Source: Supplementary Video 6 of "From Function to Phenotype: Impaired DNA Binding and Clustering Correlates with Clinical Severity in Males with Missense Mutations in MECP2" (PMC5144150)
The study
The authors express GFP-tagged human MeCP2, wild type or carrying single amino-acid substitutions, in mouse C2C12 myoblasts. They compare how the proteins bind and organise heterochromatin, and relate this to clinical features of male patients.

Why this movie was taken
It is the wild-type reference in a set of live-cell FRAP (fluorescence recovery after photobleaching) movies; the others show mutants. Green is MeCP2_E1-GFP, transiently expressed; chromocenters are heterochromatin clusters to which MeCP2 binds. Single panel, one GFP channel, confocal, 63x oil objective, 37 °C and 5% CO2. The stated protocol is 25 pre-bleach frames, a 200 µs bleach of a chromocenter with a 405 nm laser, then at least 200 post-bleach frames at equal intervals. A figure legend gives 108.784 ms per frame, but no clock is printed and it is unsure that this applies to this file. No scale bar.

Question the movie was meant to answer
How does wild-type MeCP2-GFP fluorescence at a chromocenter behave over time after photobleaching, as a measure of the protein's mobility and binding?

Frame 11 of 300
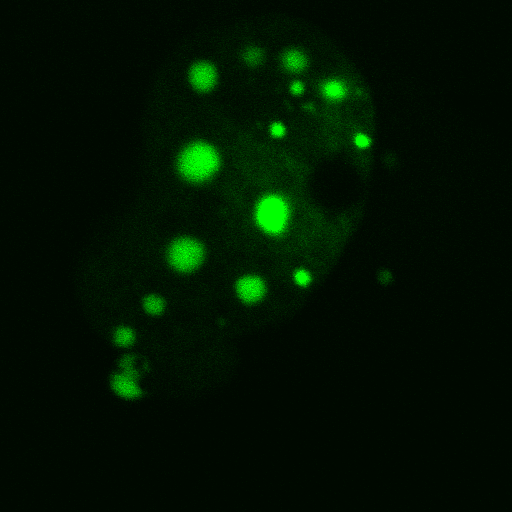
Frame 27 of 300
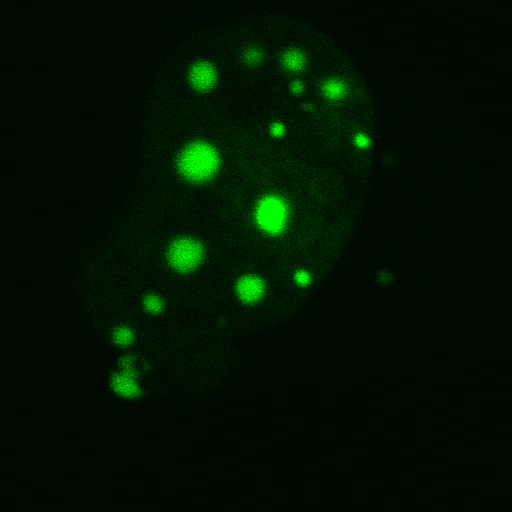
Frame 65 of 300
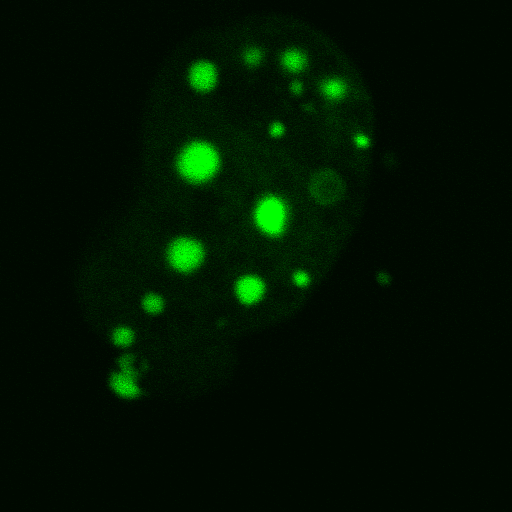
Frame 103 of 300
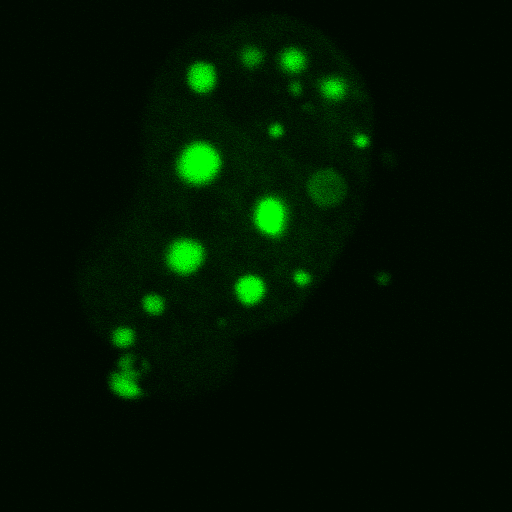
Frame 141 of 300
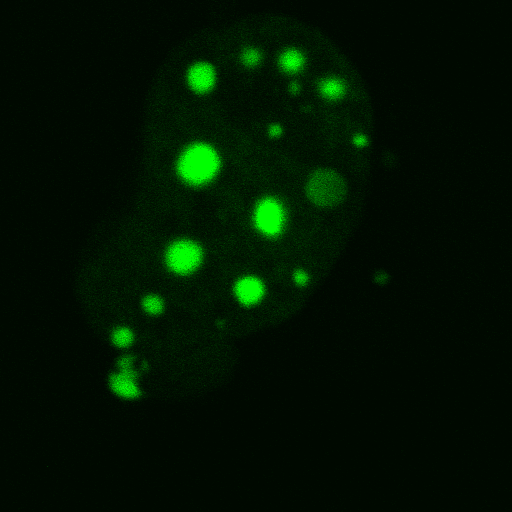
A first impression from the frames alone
The bleached chromocenter swells and stays swollen as a smooth, sharp-edged disc. Seen: the returning MeCP2-GFP outlines a body wider than the original by about a third at frame 65, 40% at frame 141 and 50% at the end. Unsaturated intact chromocenters keep their size. The body stays round, central and sharply bounded instead of fraying, so the heterochromatin seems to loosen as one coherent body. Known: 405 nm light can damage DNA, and damaged chromatin can expand quickly. Guess: a second route is that reactive oxygen from bleaching GFP inactivates the attached MeCP2 and cuts the bridges that compact the chromocenter. In that case the FRAP pulse doubles as an acute MeCP2-inactivation test, and swelling could differ between wild type and mutants.

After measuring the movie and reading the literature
FRAP-bleached chromocenter swells: known 405 nm damage response
In the wild-type movie the one heterochromatin clump hit by the bleaching laser swells to about twice its area and stays swollen, which looks like the loosening of laser-damaged chromatin that a later paper described in the same cell type with the same kind of label and laser colour.

The tests that would fix the cause, a DNA label, a damage marker, a z-stack or a 488 nm bleach, cannot be run on these files. What can be tested is size.

When the 405 nm pulse hits the wild-type chromocenter, its fluorescence falls to under a tenth, returns first as a rim and then as a flat, round disc. In this one cell three methods agree on an end diameter 1.43-1.46 times the original, about twice the area. The early third by frame 65 is partly an effect of rim-first filling; allowing for the rim gives about a quarter then, with growth to the end. Edges stay as sharp as before. The two never-saturated controls grow 1-2%; nine others are clipped by the display at some time, and their widening of up to 16-20% cannot be judged.

Of the five other movies, the bleached target swells clearly in P152R and less strongly in P152H. In T158M it also widens visibly, but a control widens as much by one of two methods. P152A, bleached as deeply, hardly changes, and R111G cannot be measured. With one cell per construct nothing follows about genotype.

The best explanation is DNA damage by 405 nm light followed by decompaction. It is inferred for these cells but shown almost exactly elsewhere: in C2C12 myoblasts with MeCP2-GFP, 405 nm irradiation enlarged chromocenter area 1.4-fold at 60 s and 1.6-fold at 120 s, lasting about two hours, whereas 488 nm irradiation did not (PMC6949026). The timing matches if a frame is about one second, as the columns of Fig. 4A suggest, although the legend says 108.784 ms.

The first reader's second route, oxygen radicals from GFP inactivating MeCP2, is untested here. The negative 488 nm result in that paper and a report that heterochromatin compartments do not need MeCP2 speak against it. A focus shift is unlikely to explain the wild-type target, but a single plane cannot exclude a contribution, and drift probably matters in T158M and R111G.

The source paper neither reports nor plots size after bleaching in the passages and FRAP figure examined. The finding is therefore real, unmentioned there, and a known response. One lead remains: the wild-type core regains 0.49 of its intensity while the whole swollen disc regains 1.01, so part of the apparent immobile fraction may be dilution. Unbleached bodies brighten 1.7-2.2 fold meanwhile, so this does not show full recovery.

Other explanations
1) Oxygen radicals from bleached GFP inactivate MeCP2 (the reader's guess): about 7% as main cause, untested here. For: of six targets WT swells most, but n = 1 each. Against, indirectly: 488 nm light, which GFP absorbs (established knowledge), gave no increase in MeCP2-GFP chromocenters; heterochromatin compartments are reported not to require MeCP2. T158M and a partly bleached R111G neighbour appear to swell but are not clean enough to exclude it; those cells also presumably keep endogenous MeCP2. 2) Measurement effect of a flat or rim-first profile: explains part of the early half-maximum excess and P152A's early 1.15, not the late 1.45 in WT. About 4%; larger for P152H, where the fit gives only 1.08. 3) Focus or z movement: about 5%. In WT the target grows far more than any control, but a single plane cannot exclude it, and drift probably contributes in T158M and R111G, where controls widen too. 4) Heating or direct mechanical swelling: about 4%; growth continues for hundreds of frames after the pulse.

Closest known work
PMC6949026 (Chagin 2019; opened) is the nearest: same cell line, MeCP2-GFP label, confocal 405 nm laser on a chromocenter, area growth within a minute, sustained ~2 h then reversed; 488 nm control negative; similar in HeLa with MBD1-GFP. Differs: deliberate microirradiation with measured energy, repair markers, rat MeCP2 fusion, no FRAP recovery or Rett mutants. What is left as new is only that an ordinary FRAP bleach gives the same swelling, and its possible effect on FRAP readings. PMC11079052 (opened): MeCP2-EGFP FRAP with incomplete recovery; swelling not mentioned in the passages read. Seen only as search results: PMC6690239 (visible-laser damage types), PMC4169462 (photoswitching artefacts in FRAP), PMC7163299 (heterochromatin compaction states).

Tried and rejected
Results against or weakening the reading: P152A target 1.05, 1.01 and 1.08 by the three methods, against controls up to 1.03. P152H target only 1.08 by fit and 1.12 by edge, with a control at 1.07 by edge, and none of its 12 controls stayed unsaturated throughout. P152R control (204,274) reads 1.10 half-maximum, 1.13 edge, 1.19 fit, against a target of 1.21-1.27. T158M control (288,207) reads 1.29 by edge, as much as the target, 1.09 by fit; only two half-maximum controls were usable. R111G: target 1.08 by edge and 1.44 by an unstable fit; controls read 0.90-1.38, so its partly bleached neighbour (1.24 fit, 1.50 edge) is a visual impression only. WT large controls widen 8-20% while saturating, so they neither support nor clear the claim. Rejected: half-maximum in the first 30-40 frames (ring-shaped signal); disc fits in T158M and R111G (unstable); any comparison of genotypes (one cell each, zoom, pulse energy and target size unknown).

